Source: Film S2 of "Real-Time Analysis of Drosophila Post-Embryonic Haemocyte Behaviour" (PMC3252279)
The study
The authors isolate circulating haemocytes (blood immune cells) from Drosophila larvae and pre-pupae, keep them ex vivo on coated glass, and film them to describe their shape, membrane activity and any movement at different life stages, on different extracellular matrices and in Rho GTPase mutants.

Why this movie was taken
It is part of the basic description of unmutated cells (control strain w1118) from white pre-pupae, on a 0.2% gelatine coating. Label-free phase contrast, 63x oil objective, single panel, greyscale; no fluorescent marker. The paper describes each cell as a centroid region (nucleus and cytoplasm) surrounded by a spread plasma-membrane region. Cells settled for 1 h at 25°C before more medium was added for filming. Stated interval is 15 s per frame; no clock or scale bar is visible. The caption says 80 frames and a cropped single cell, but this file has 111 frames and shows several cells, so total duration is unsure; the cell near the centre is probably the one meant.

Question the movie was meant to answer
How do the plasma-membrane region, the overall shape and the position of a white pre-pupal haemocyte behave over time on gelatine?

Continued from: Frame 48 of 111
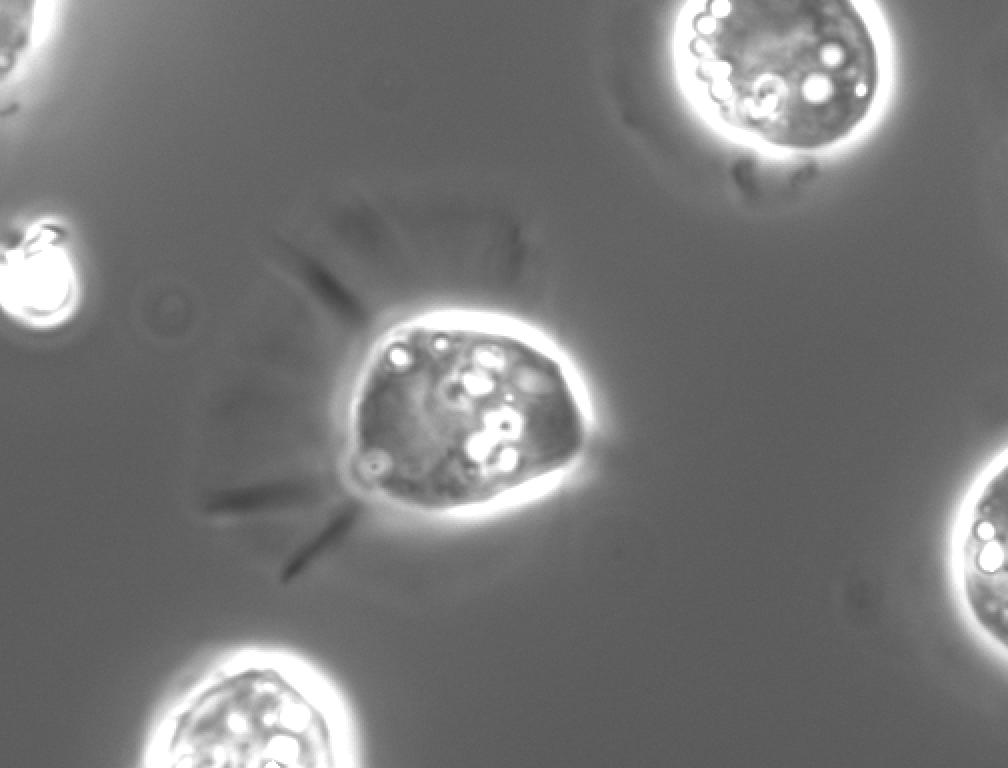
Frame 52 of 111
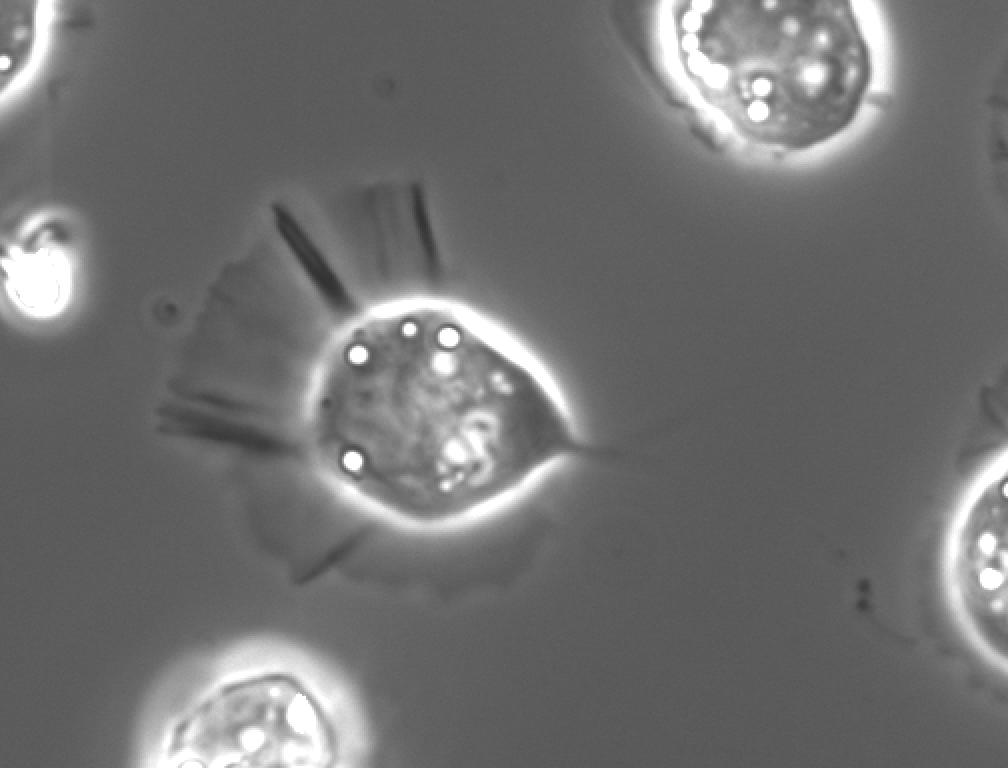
The central haemocyte keeps crawling behind its broad sheet, but its front outruns its rear. Over about 60 s the front moves roughly twice as far as the rear tip, so the body stretches into a teardrop, and the front bulge is absorbed into a smooth, broad edge. Probably new front attachments pull the body forward while one trailing attachment resists: a fine thread now trails from the rear point, like a retraction fibre.

The ribs rearrange as the cell passes. A new rib beside the upper one sharpens as the older fades, leaving a single stout rib; two lower ones converge as their tips advance. The lowest rib's tip stays almost in place while the body moves on, as if anchored to the gelatine.

A refocus in the last step sharpens ribs and inclusions, so the thread may not be new; the neighbours also change abruptly there, so a short recording gap is possible. The pale region becomes small refractile spots, so it may have been blurred inclusions rather than a vacuole.

The upper neighbour's side sheet condenses into a dark fold, and its body edges that way.

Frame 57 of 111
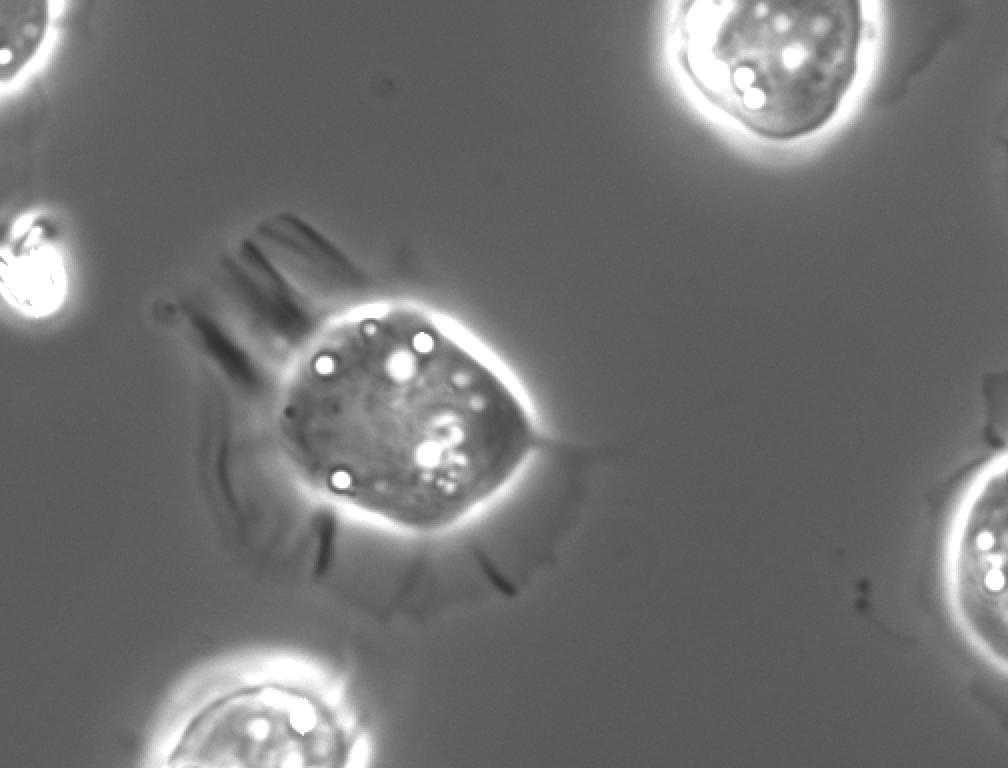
The central haemocyte keeps travelling, but its rear now catches up while its leading sheet breaks up. Over about 75 s the pointed rear moves farther than the front, so the teardrop shortens; inclusions shift forward unequally, those near the upper flank most. The trailing thread persists as its root is drawn along, supporting a retraction fibre whose anchorage is yielding or sliding under tension.

At the front, the membrane between the two main ribs crumples within about 30 s and the ribs swing together, while the upper fan folds in beside them. Lost adhesions and lateral tension probably bundle this membrane into parallel folds. Meanwhile the lower flank's sheet spreads toward the rear point and gains new short ribs. The lowest rib, whose tip seemed anchored, splays and is replaced by a shorter one, and the neighbouring lobe's margin finally buckles. Protrusion is therefore moving off the direction of travel, though the body has not yet turned.

The upper neighbour loses its fold, edges away and spreads a faint sheet on its far side.

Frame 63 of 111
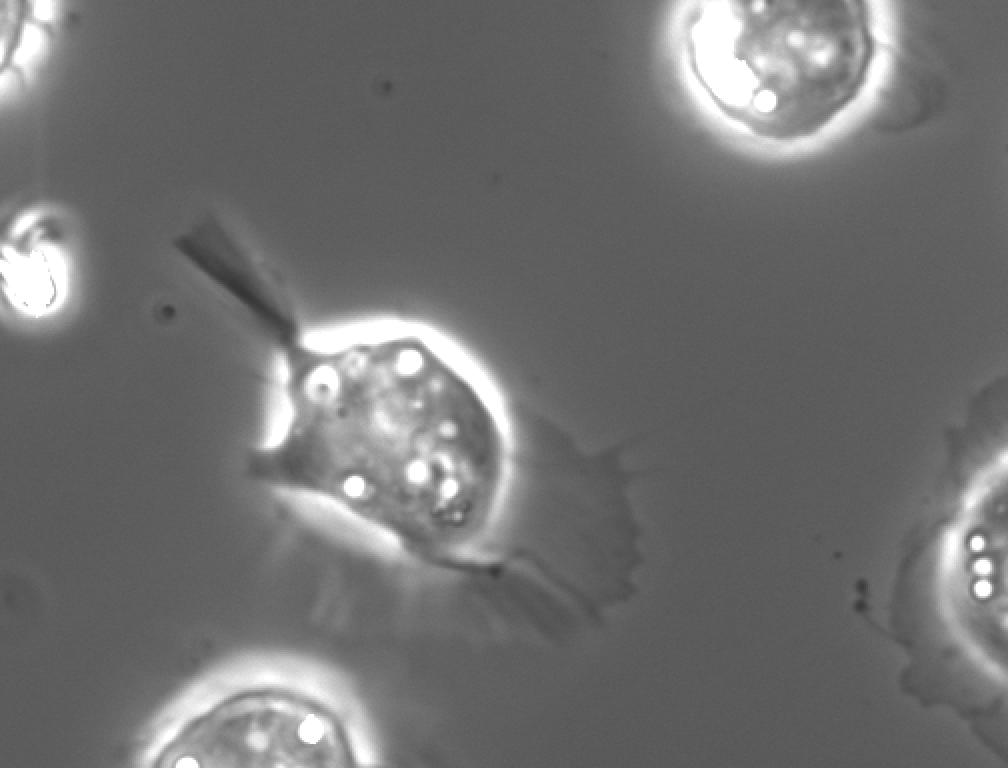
The central haemocyte shifts its protrusive activity from its front to its rear, and forward travel gives way to a slight backward shift. The leading ribs bundle into one long, dark process and the neighbouring lobe collapses, leaving the front edge slung inward between two corners, as expected for a cortex under tension between surviving attachments. Meanwhile the lower-flank sheet grows steadily past the rear point, apparently along the trailing thread, probably through new actin assembly there.

Inclusions and the rear point still creep forward until the last step. Then the rear rounds off, consistent with tension releasing, while several inclusions shift toward the new sheet and the lower-flank membrane folds into strands. That abrupt step coincides with refocusing and changes in other cells, so a recording gap is possible; one step cannot establish reversed migration.

The haemocyte beyond this new sheet spreads a broad, ruffled one of its own toward the central cell, and the upper neighbour's far-side sheet enlarges.

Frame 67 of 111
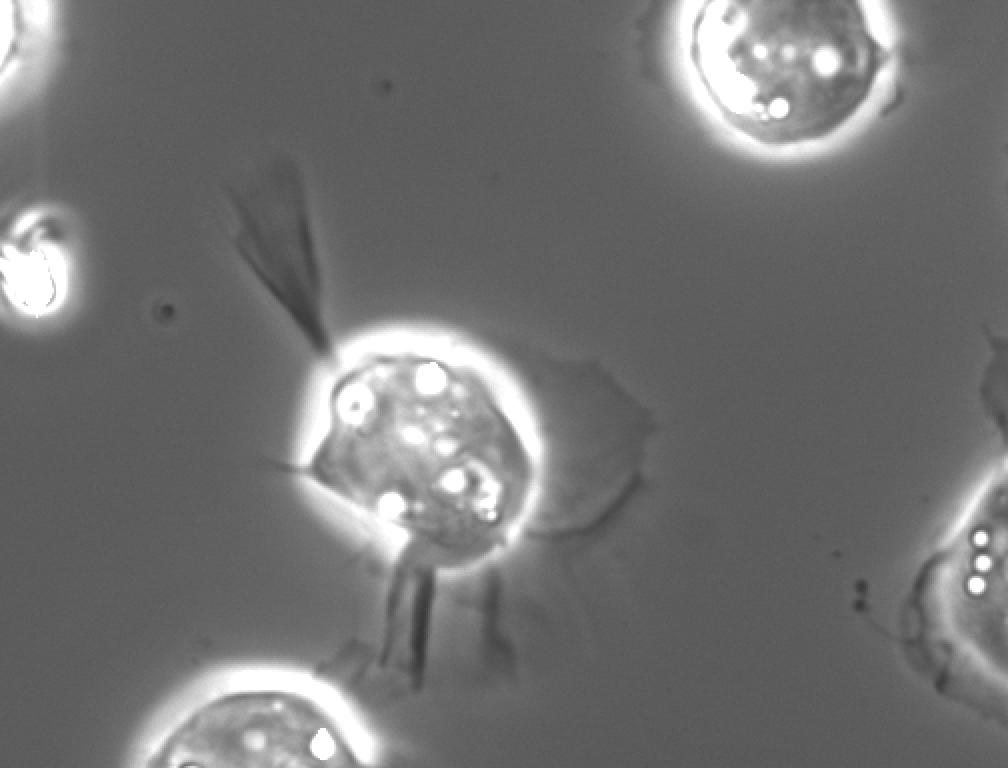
The central haemocyte has now reversed its travel: inclusions at both ends shift steadily toward the former rear over about 60 s while nearby stationary material holds its place, so the backward step I treated cautiously before was the start of real movement. The new front sheet's margin advances little, so the body is moving into membrane already laid down, probably pulled by contraction against its attachments. The sheet's lower part is lost within about 15 s and its edge there becomes a dark fold, leaving a smaller lobe.

At the former front, the lower corner withdraws, leaving a fine thread like a retraction fibre. The long process's root is dragged along; it thins to a rod, then swings and reopens as a ribbed fan, so it was probably folded membrane. The folded, blurred lower-flank membrane sharpens again into a ribbed process that reaches slightly beyond the old sheet, up to the lower haemocyte's edge. It is probably gathered from the existing sheet as much as newly grown, and overlap can't be told from contact.

The upper neighbour's far-side sheet shrinks to a clump, and the facing haemocyte's ruffled sheet folds back.

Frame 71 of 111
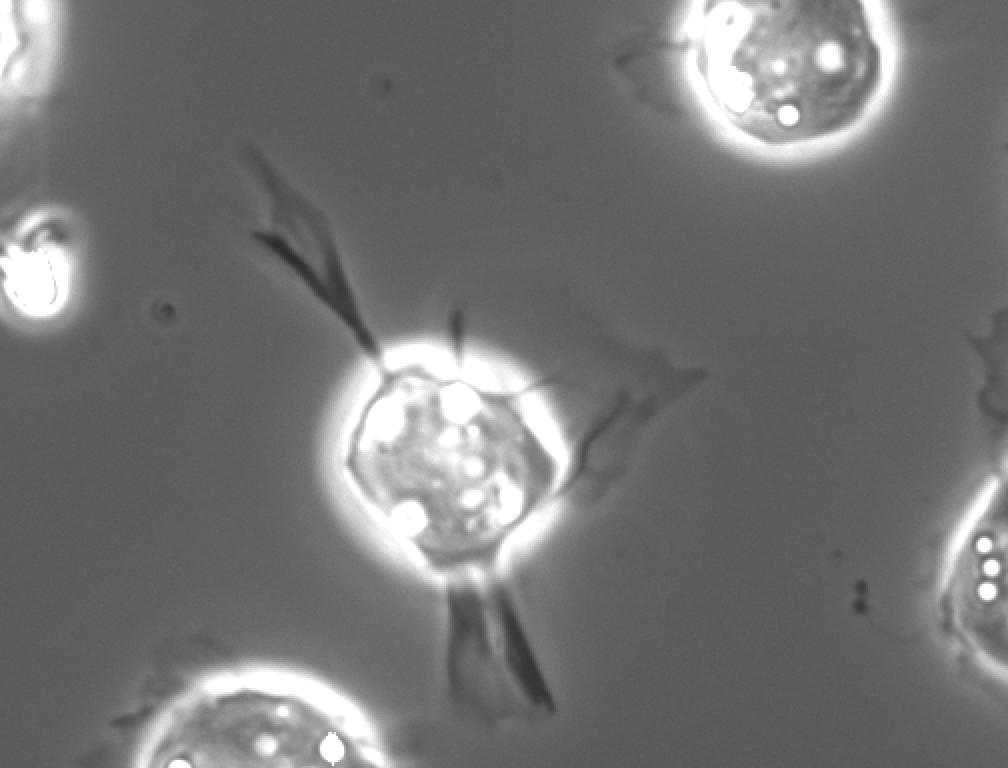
The central haemocyte continues its reversed travel as its former front now releases. Over about 60 s its inclusions shift toward the new sheet, those on the trailing side most, so the body shortens and rounds while nearby stationary material stays put. The trailing thread fades within about 30–45 s and its corner flattens, as expected if its last attachment gave way. The ribbed fan's root is dragged along, but its far end keeps its outward reach and it narrows into a fork, probably drawn taut between surviving attachments and the advancing body.

The leading sheet spreads around the upper flank, where new ribs rise, and extends a point. Its lower margin straightens, then crumples against the body, so the front is only partly adherent. The sideways protrusion widens into two ribbed processes, and the body tapers toward them, suggesting they bear tension.

The facing haemocyte loses most of its folded sheet. The upper neighbour swaps its far-side clump for a small process facing the central cell, and the lower haemocyte spreads a faint fold on its far flank.

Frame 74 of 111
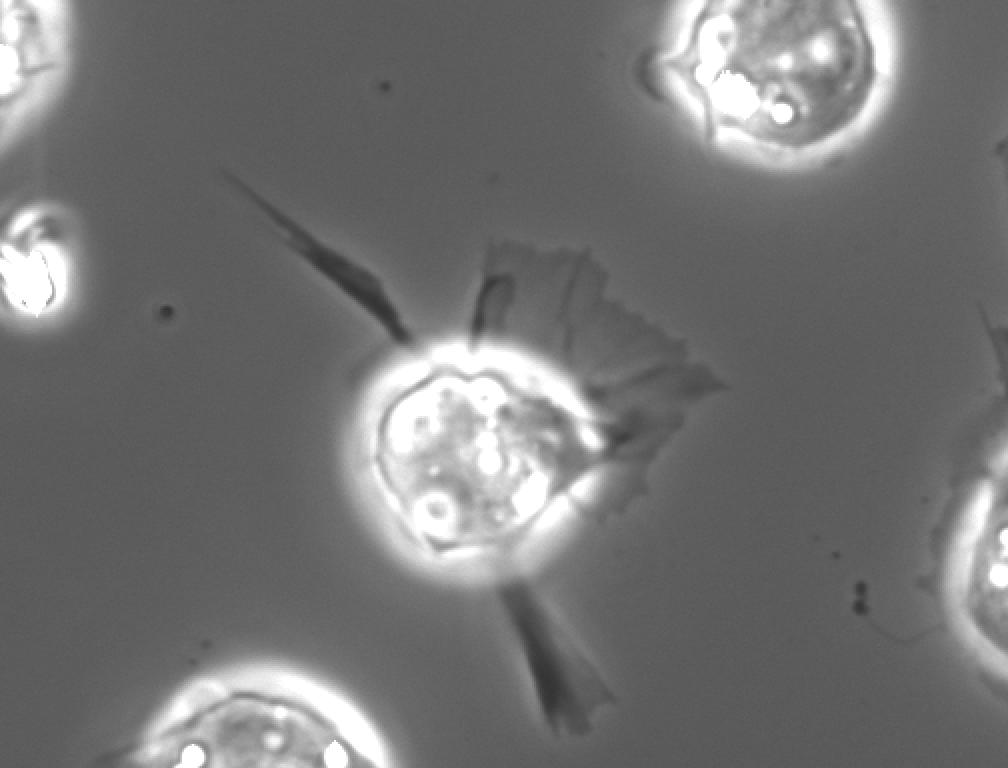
The central haemocyte keeps travelling toward its new sheet, now with its front better spread. Over about 45 s its inclusions and trailing edge advance while nearby stationary material holds its place, and their path bends toward the upper flank. The sheet widens across the upper flank and gains a toothed margin, and its crumpled lower part spreads again, probably as actin assembly pushes membrane out between stiff ribs. In the last step the body draws out into a point among the inner ribs, probably pulled by attachments there. That step also brings sharper focus and abrupt changes in the neighbours, so it may hide a recording gap, and its speed can't be trusted.

At the rear, the fork closes into one long blade, its tip still far out while its root is dragged along, consistent with stretching under tension. The two sideways processes bundle into one that swings forward with the body as the taper above them disappears, so they were less firmly anchored than I suggested.

The upper neighbour's process curls inward as its body points toward it, while the lower haemocyte largely loses its flank fold.

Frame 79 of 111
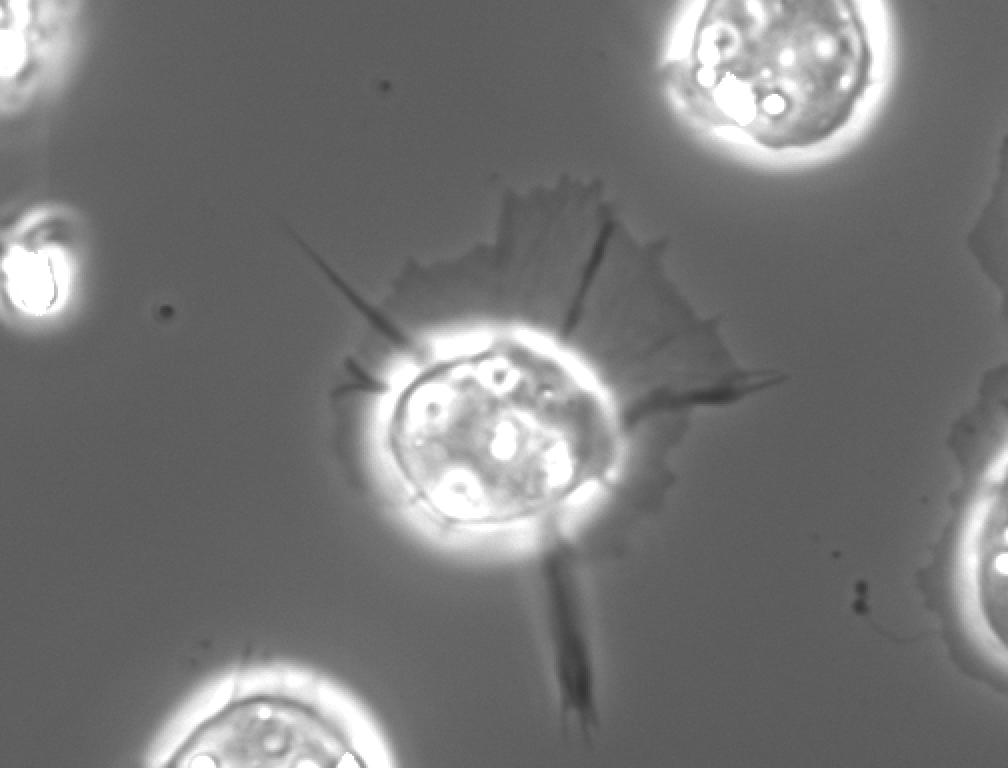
The central haemocyte keeps travelling toward its broad sheet while spreading membrane around much more of its perimeter. Over about 75 s its inclusions shift together toward the enlarging upper-flank sheet, and the point drawn out among the inner ribs broadens into a smooth front, probably as cytoplasm catches up or local tension eases. The toothed margin advances past the old rear blade's root, and a small ribbed sheet opens beyond it, so actin assembly is probably spreading sideways along the edge. At the front, several ribs gather into one longer rod; the membrane below is partly lost, then re-extends.

The rear blade's tip holds for about 30 s, then retracts increasingly fast as its thickened part slides into the base, consistent with an attachment yielding and folded membrane returning to the cell. The lower process narrows from a fan to a frayed rod, its tip almost fixed while its root follows the body, suggesting anchorage under tension.

The upper neighbour absorbs its process and rounds off, while the facing haemocyte spreads a toothed sheet.

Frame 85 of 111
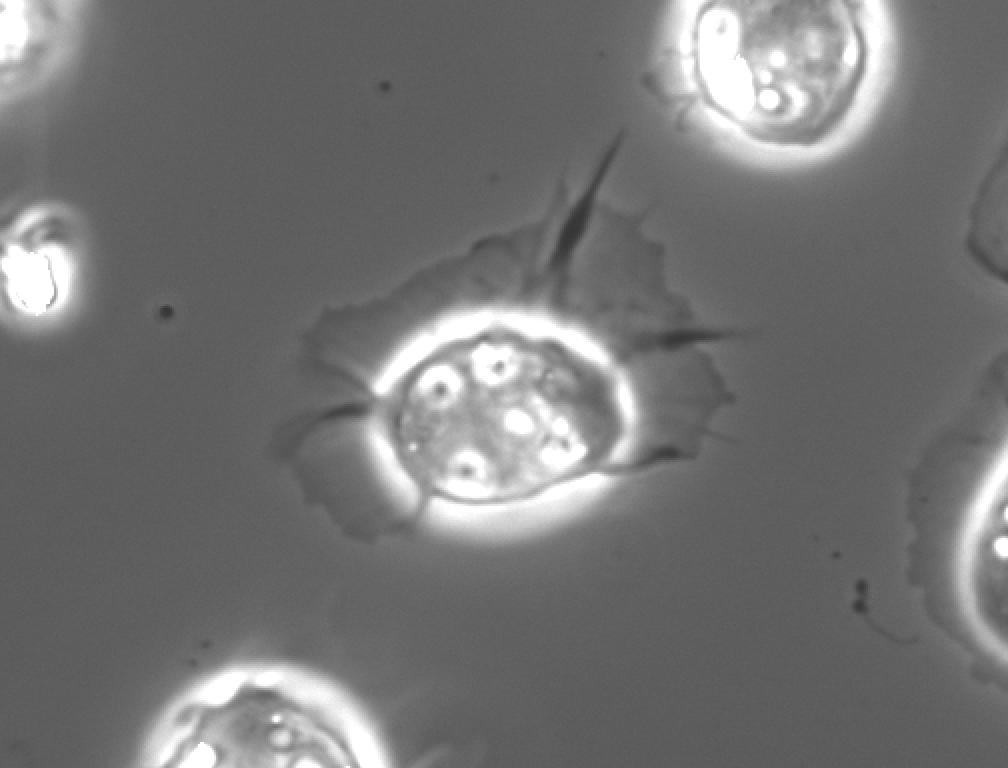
The central haemocyte releases its last long trailing process and turns its travel toward the upper-flank sheet. Over about 90 s its inclusions and lower edge shift that way by similar amounts while nearby stationary material stays put, so the body translocates rather than just stretching. The lower process holds its reach for about 15 s, then thins to faint threads, while a blurred strand beside its root swings onto the adjacent flank and ends as a short rib. Probably its tip adhesion failed and the slack membrane lifted off the gelatine and was swept along the edge. The old rear blade shrinks away by about 60 s.

Sheets now spread over both flanks, including one bounded by ribs at the blade's side, but not along the lower edge. There the cortex flattens between two drawn-out corners, suggesting tension. At the front, several ribs converge into one stout rod that outreaches a partly withdrawn margin, so bundling accompanies renewed spreading.

The facing haemocyte's sheet broadens, while the upper neighbour grows a crumpled side process.

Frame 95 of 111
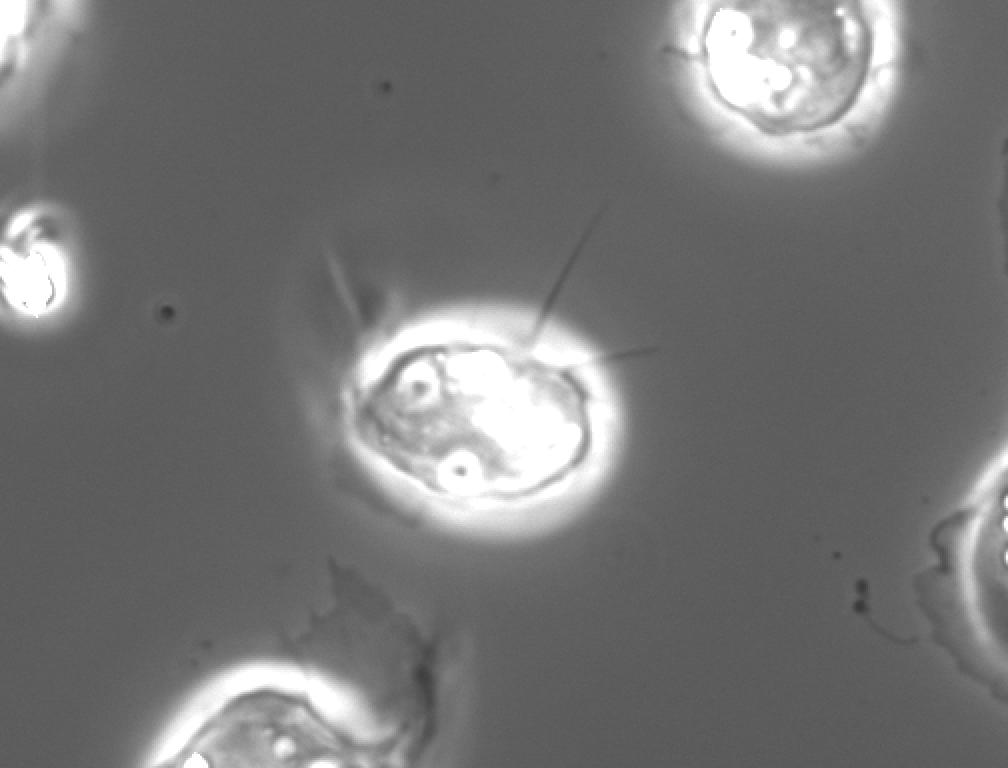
The central haemocyte loses nearly all its spread membrane and stops moving toward the upper flank. Over about 150 s the sheet fails in sequence. The front margin between the ribs recedes within about 45-75 s, while the stout rod thins to a needle that shortens, probably as bundled membrane drains back from a stiff actin core.

The sheet on the old blade's side goes differently: it blurs while nearby stationary material stays sharp, so it is lifting off the gelatine. It curls into a bright-edged ruffle and folds against the body by about 120 s. Adhesion loss with contraction probably explains both. The halo then widens and inclusions brighten and merge optically, consistent with thickening. The body edges shift abruptly toward that folded membrane in the last 30 s, but one lower inclusion barely moves, so this is mainly deformation.

The lower haemocyte does the reverse: a raised flap settles into a broad, toothed sheet toward the central cell, as the facing haemocyte's sheet partly crumples. The collapse is therefore not shared by every cell.

